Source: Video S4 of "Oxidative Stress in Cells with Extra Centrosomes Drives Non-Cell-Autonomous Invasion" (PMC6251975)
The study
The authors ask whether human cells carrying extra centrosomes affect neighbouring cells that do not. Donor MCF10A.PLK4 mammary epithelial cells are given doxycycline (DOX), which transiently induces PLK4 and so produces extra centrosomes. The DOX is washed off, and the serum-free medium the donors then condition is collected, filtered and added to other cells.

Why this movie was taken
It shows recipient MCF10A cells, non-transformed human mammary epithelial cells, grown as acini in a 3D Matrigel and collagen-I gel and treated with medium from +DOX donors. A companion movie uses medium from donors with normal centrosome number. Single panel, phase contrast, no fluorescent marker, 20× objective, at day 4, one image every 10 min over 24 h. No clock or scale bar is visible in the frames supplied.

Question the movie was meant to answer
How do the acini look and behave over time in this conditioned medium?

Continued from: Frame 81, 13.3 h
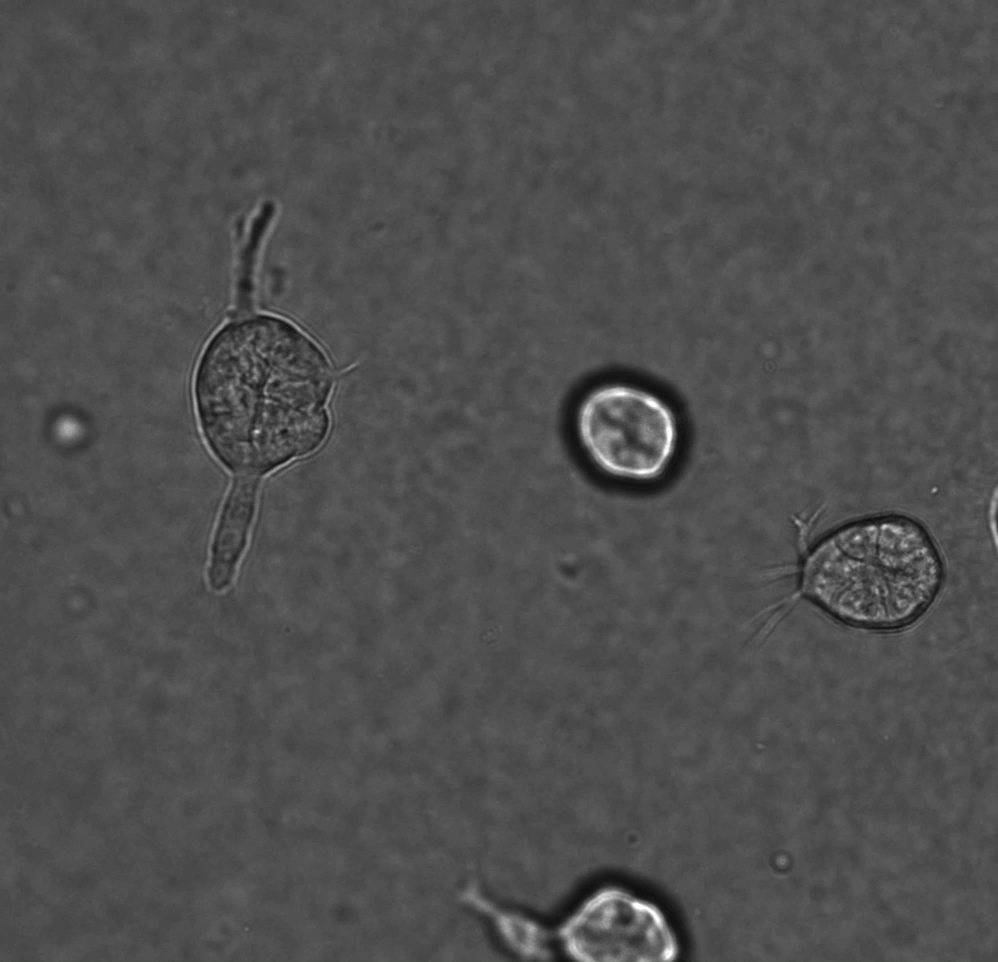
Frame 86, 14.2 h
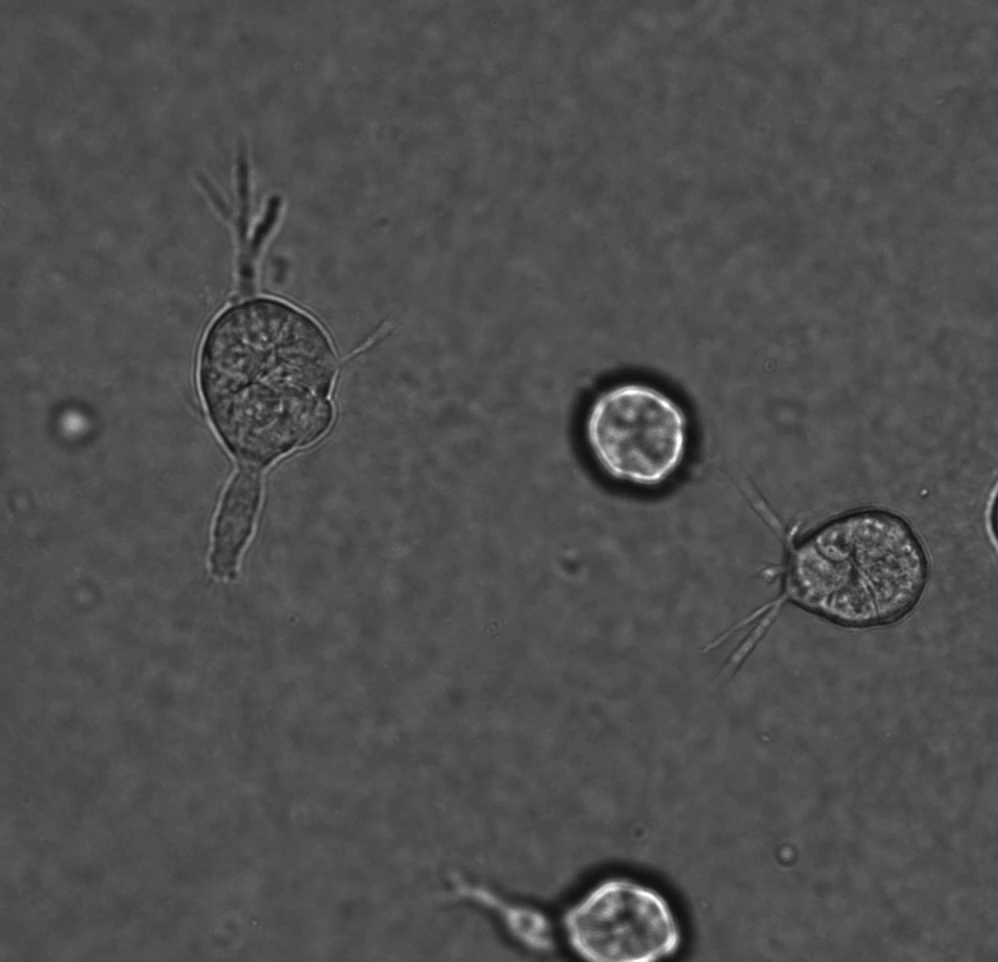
The acinus beside the central one turns its fan of spikes into fewer, stronger protrusions and moves toward them. Its lower pair thickens and lengthens, the middle spikes shrink to a knob, and a new spike from 13.8 h grows toward the central acinus. Its body advances roughly a seventh of its width; a speck behind it follows about two-thirds as far, while gel ahead shifts slightly the opposite way, toward it. The gel is therefore being strained across the acinus, most simply because anchored protrusions transmit actomyosin traction into it. Internal cell outlines shift, but no cell leaves.

The large acinus renews invasion at its upper pole: a slender arm extends from 13.7 h and a second from 13.8 h beside the older thick arm, and the body stretches slightly toward them. Its flank spike lengthens, while the lower stub stays stalled.

The edge acinus's swollen base now looks more like a separate cell body behind a narrow neck, strengthening the emerging-cell reading, though the halo obscures any connection. Faint bumps at the central acinus's rim may be first protrusions, but it remains round.

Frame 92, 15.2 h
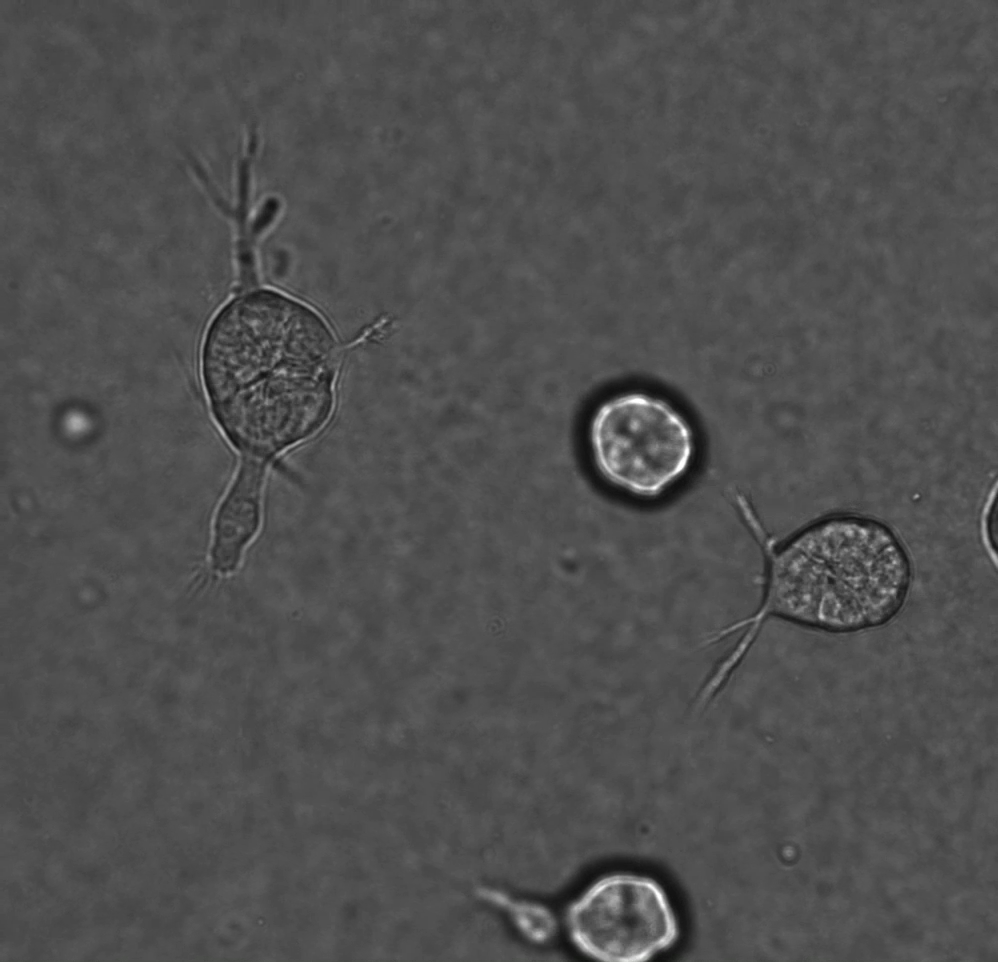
The acinus beside the central one is turning protrusion into movement. One lower arm lengthens while its partner lags, the middle knob dwindles, and the upper process thickens before shortening by 15.2 h. The front draws taut between these anchors, and the body advances about another seventh of its width, still cohesive. The speck behind follows, and the central acinus shifts slightly toward it. Both suggest actomyosin traction straining the shared gel, although the central acinus could be moving itself. Its rim bumps have faded, weakening the idea of first protrusions.

The large acinus probes more widely: its flank spike forms a ragged, branched tip by 15.0–15.2 h, a new spike appears near the lower taper, and the flank lobe flattens. Fine spikes return to the stalled lower stub, whose rounded inner outline, perhaps a nucleus, supports a cell body held there. The neck widens, but that cell does not leave.

The edge acinus's probable emerging cell retracts its leading process, mainly after 14.8 h, and becomes more compact, likely after losing grip ahead.

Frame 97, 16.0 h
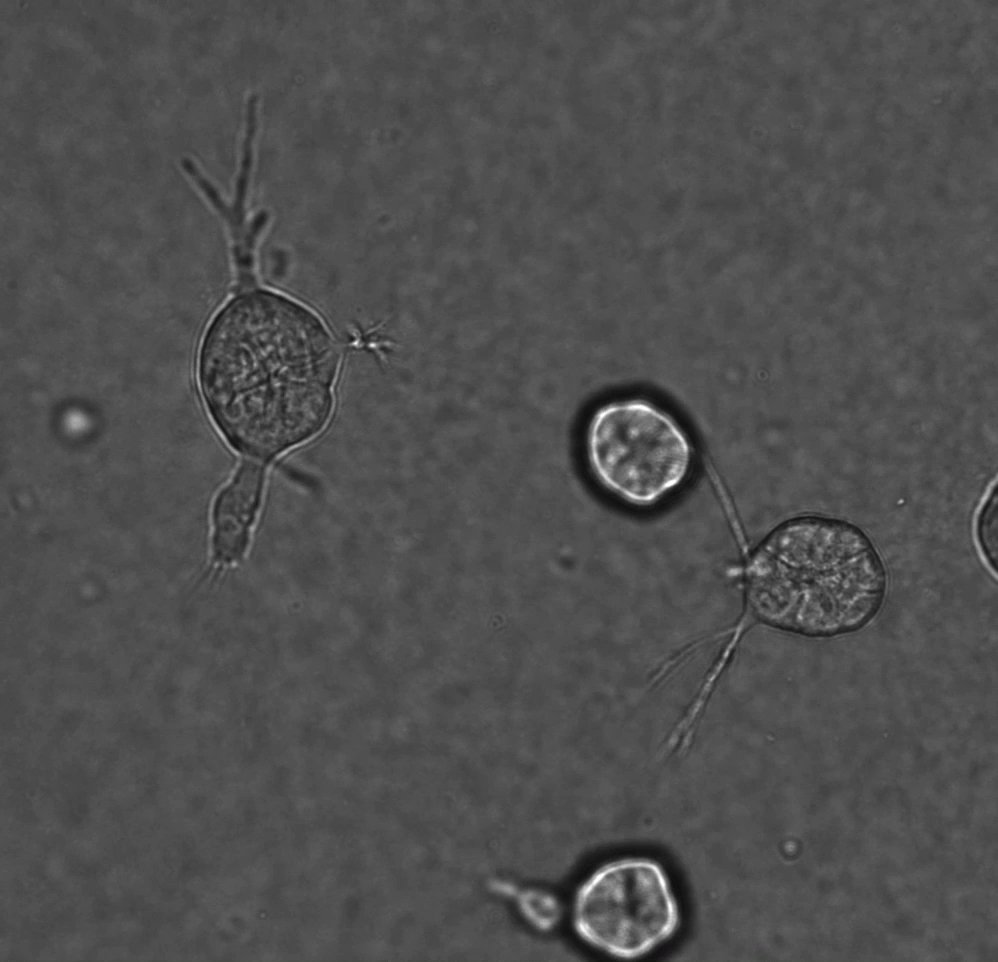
The acinus beside the central one is pulling itself forward while advancing all its anchors. Its upper process lengthens by about half and reaches the central acinus's halo by about 15.7 h, which hides whether the cells touch. Both lower arms extend, the lagging partner catching up, and their tips fray by 16.0 h, probably as actin-rich fronts seek new grip. The body advances about a fifth of its width and rounds up as its taper shortens, suggesting the rear is catching up with the front. The middle knob, previously dwindling, regrows between the anchors.

The speck behind follows about two-thirds as far, and the central and lower edge acini shift slightly toward the moving acinus. This better supports traction straining the shared gel, although the acini may also move themselves. The central acinus remains round, without outgrowth.

The large acinus lengthens its main upper process, turns its flank spike into a star-like tuft and thickens the spike near its lower taper. Its lower stub remains stalled, and the edge acinus's probable emerging cell stays behind its neck, so neither cell escapes.

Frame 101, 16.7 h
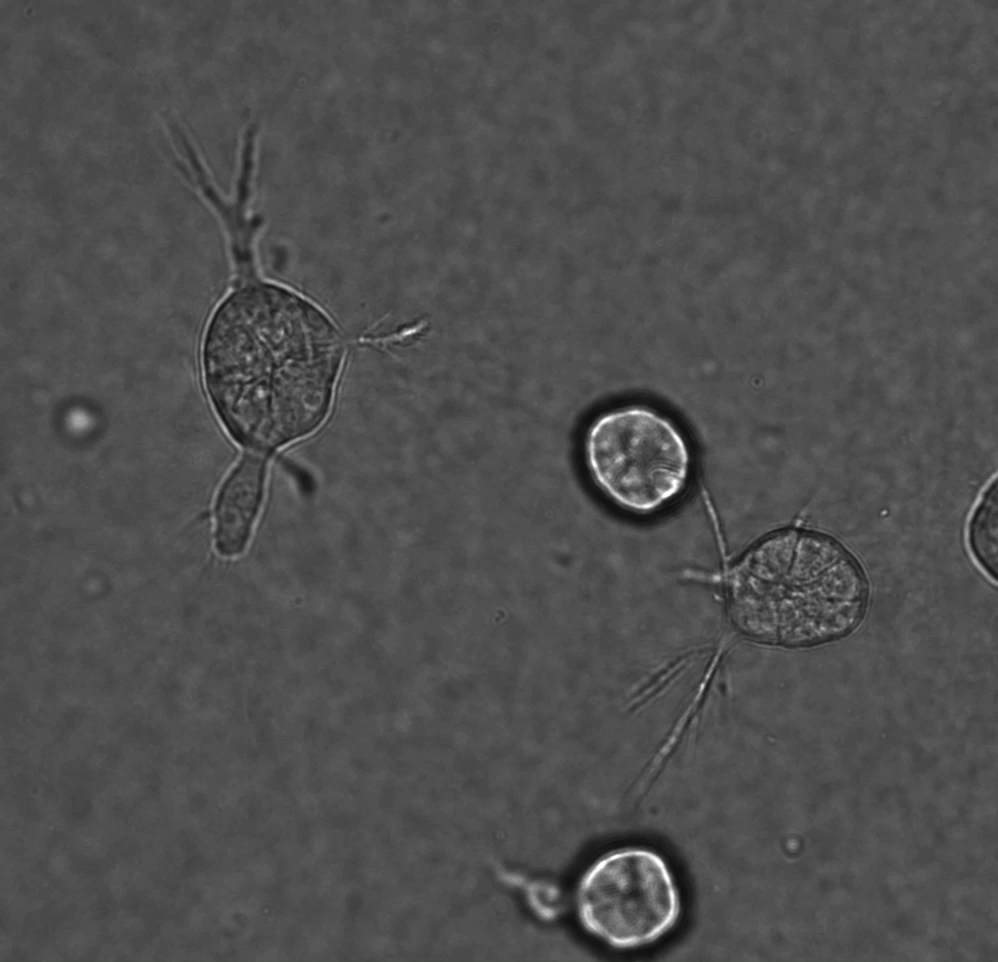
The acinus beside the central one keeps hauling itself forward, advancing about another seventh of its width. Its longer lower arm pushes its tip close to the edge acinus's halo, but lengthens only by about a seventh because its base moves up behind it, while its partner separates into parallel strands. The middle knob, which had dwindled and regrown, becomes a slender process by 16.7 h. Its upper process shortens and thins as the body nears its far end, as expected if an anchored process is reeled in. A small spike appears from 16.5 h away from the front, where a cell border meets the surface, so another cell may be starting to protrude. The speck behind and the neighbouring acini again shift inward, supporting traction through the gel.

The large acinus shifts growth among its protrusions: the flank tuft becomes one longer, directed process by 16.5 h, and the angled upper arm frays and lengthens as the straight one shortens. The spike near the lower taper becomes a blunt club. The lower stub loses most tip spikes and smooths, probably losing grip; its cell stays attached.

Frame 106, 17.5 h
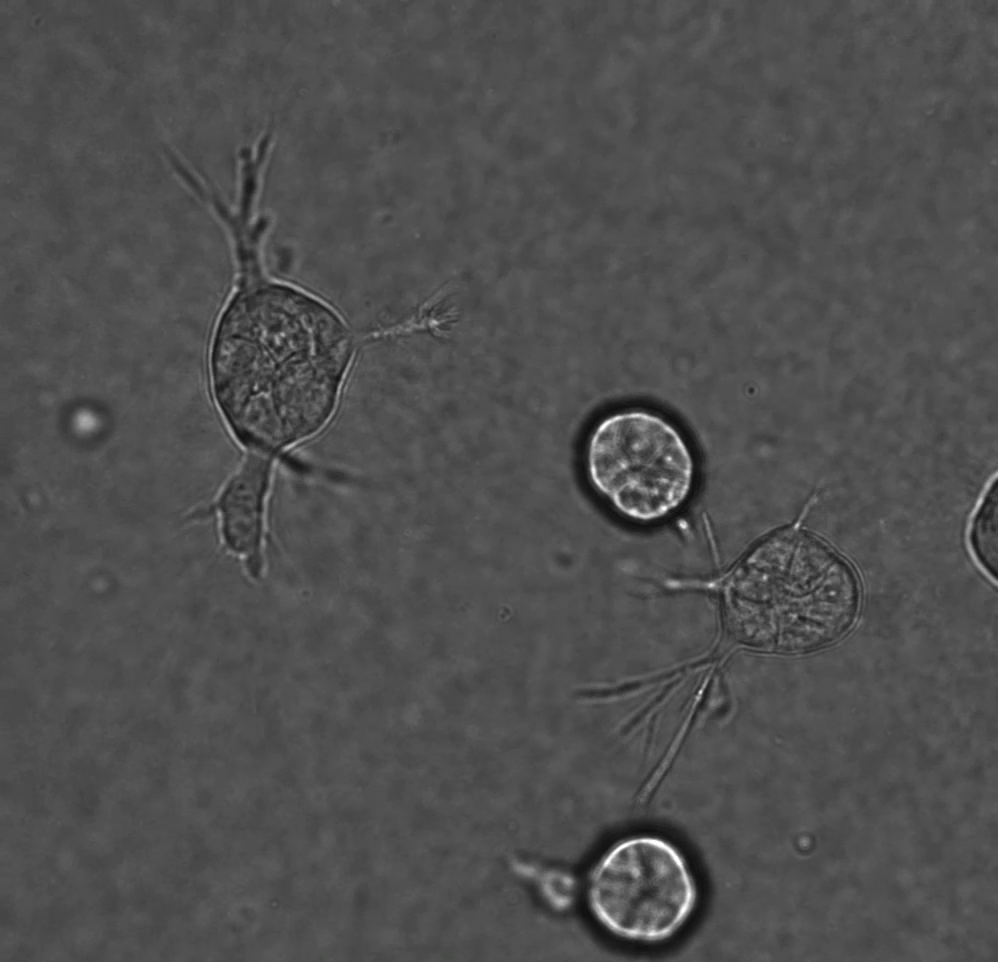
The central acinus, long rounded and quiet, probably puts out its first protrusion of this phase. A short process appears at its rim from 16.8-17.0 h, facing the moving acinus, and persists with a swollen tip. It may be responding to gel tension, or a contact fragment may have been left there. Its internal cell outlines also sharpen, suggesting rearrangement.

The acinus beside it slows but searches more widely. Its lagging lower arm splays into several branches, one lengthening strongly to the side. Its middle process lengthens and forks, while the upper one keeps shortening. The spike away from the front grows, supporting a second protruding site. The longer lower arm stops advancing, and the edge acinus is again drawn inward, consistent with traction through the gel.

The large acinus revives its lower stub: a narrow tip emerges by 17.2 h and side spikes lengthen, so its lost grip was temporary. The nearby club extends a slender process from 17.3 h, and the flank process fans at its tip, probably exploring for adhesion. No cell leaves.

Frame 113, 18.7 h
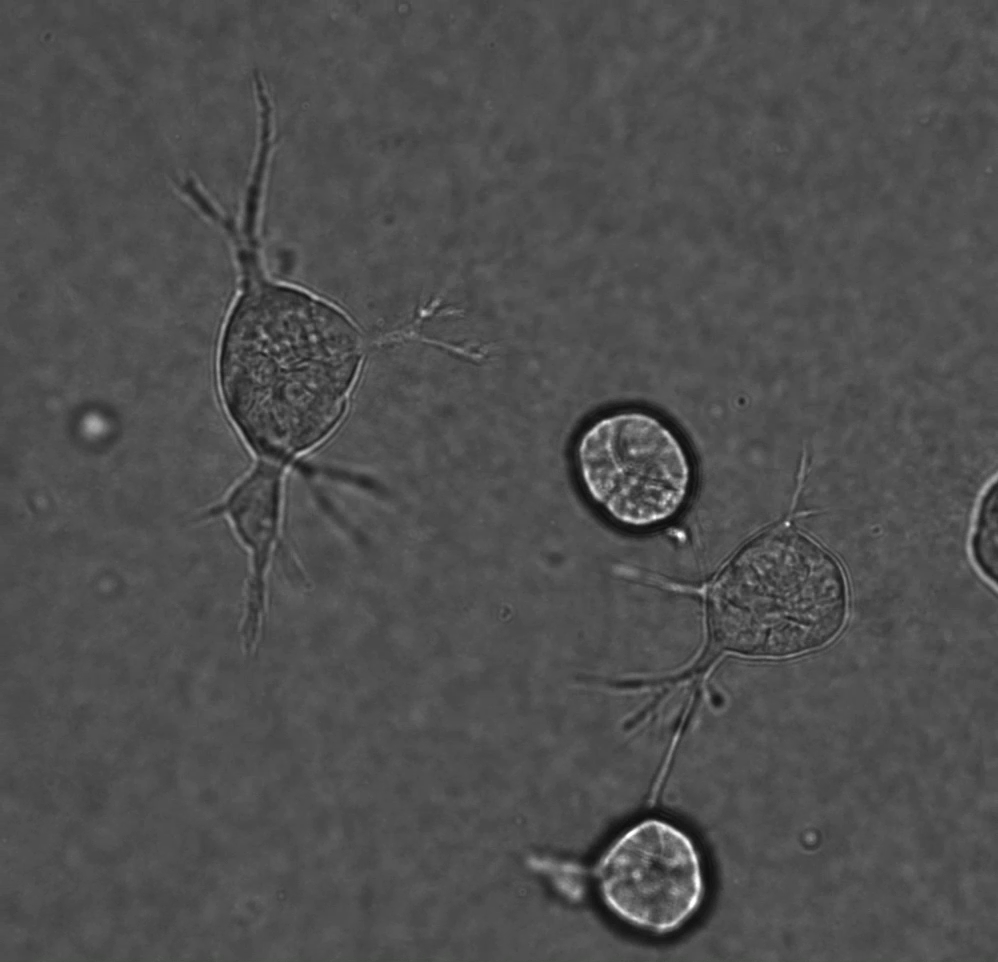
The acinus beside the central one now appears mechanically coupled to the edge acinus. Its longer lower arm meets the neighbour's halo, straightens and shortens slightly, while the neighbour moves toward it and draws its facing surface into a blunt point by about 18.0-18.3 h. This local deformation suggests actomyosin pull, through direct adhesion or taut matrix; the halo hides which. The moving acinus itself advances only slightly. Its middle process loses its fork, the side branches of its lower arm shorten and its upper process thins almost to nothing. The spike away from the front roughly doubles and gains a side branch, confirming a second protruding site.

The large acinus extends its straight upper arm as the angled one shortens, and its flank fan resolves into two arms by 18.3 h. The cell in its lower stub repolarises: a long leading process emerges, mostly by 18.3 h, and its body narrows into a spindle, yet it stays attached. The club gains a second process. The central acinus only elongates and keeps its short process.

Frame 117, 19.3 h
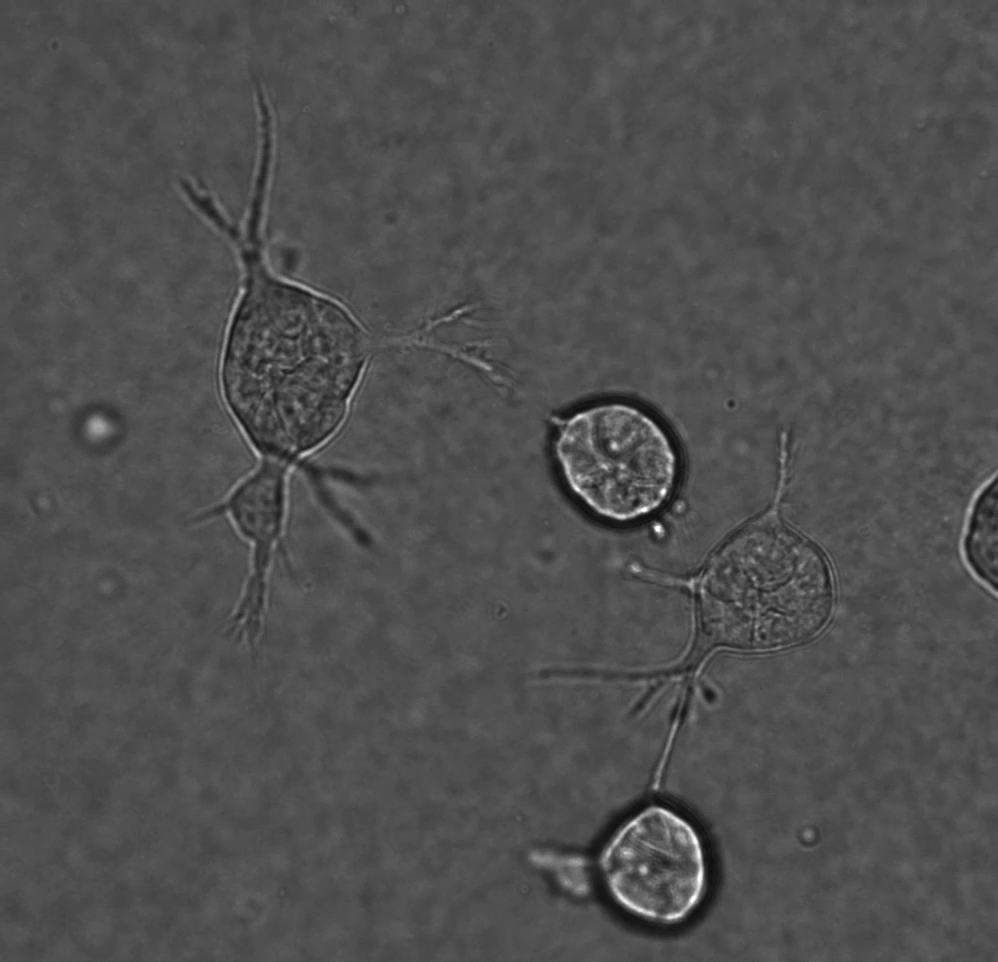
The central acinus probably begins protruding toward the large one. A short spike appears on its facing side by about 19.0-19.2 h, and the acinus shifts that way as the large acinus's flank arms lengthen and fan toward it. Those arms may be straining the gel between them, or the new spike may be gripping it; no contact is visible. The material at its opposite rim separates into beads, making a contact fragment or blebs more likely there than a growing process.

The acinus beside it switches its growth to one side arm, which straightens and lengthens while the shorter branches lag. Its middle process retracts late, ending in a swollen tip, probably after losing grip. The arm joining it to the edge acinus stays straight as that neighbour moves closer and remains pointed, supporting sustained tension.

The large acinus thickens one process on its club as the other shortens. Its lower cell frays at the leading tip but stays attached.

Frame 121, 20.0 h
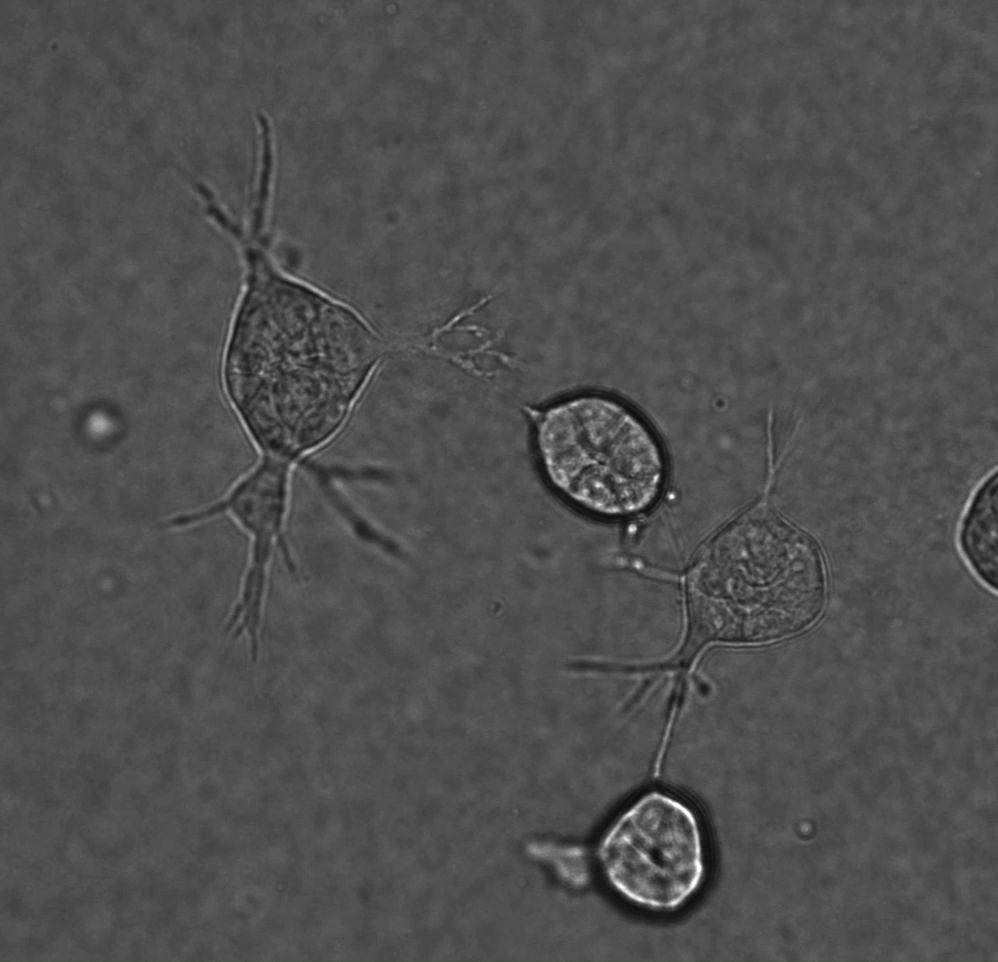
The central and large acinus now pull toward each other. The central acinus elongates, sharpens its spike into a taut point and shifts toward the large one, while the large acinus's flank draws out into a longer taper behind its fan. Gel beside the fan's tip and specks trailing the central acinus move the same way, about two-thirds as far as the acinus, whereas gel on the other side of their gap hardly moves. The pull is thus local and strains the gel, probably by actomyosin traction from one or both; the fan and point do not visibly touch.

The acinus beside the central one retracts its dominant side arm by about a quarter, so that direction fails for now. Its middle process resumes growth beyond its bead by 20.0 h, and its spike away from the front splits into two fine strands. Faint straight lines toward the central acinus become clearer, perhaps thin protrusions or taut collagen. The rim beads there now include a short stalk, reviving the growing-process reading. The edge acinus is still drawn closer.

The large acinus shortens its straight upper arm but lengthens its club process. Its lower cell extends a side spike and narrows, yet stays attached.

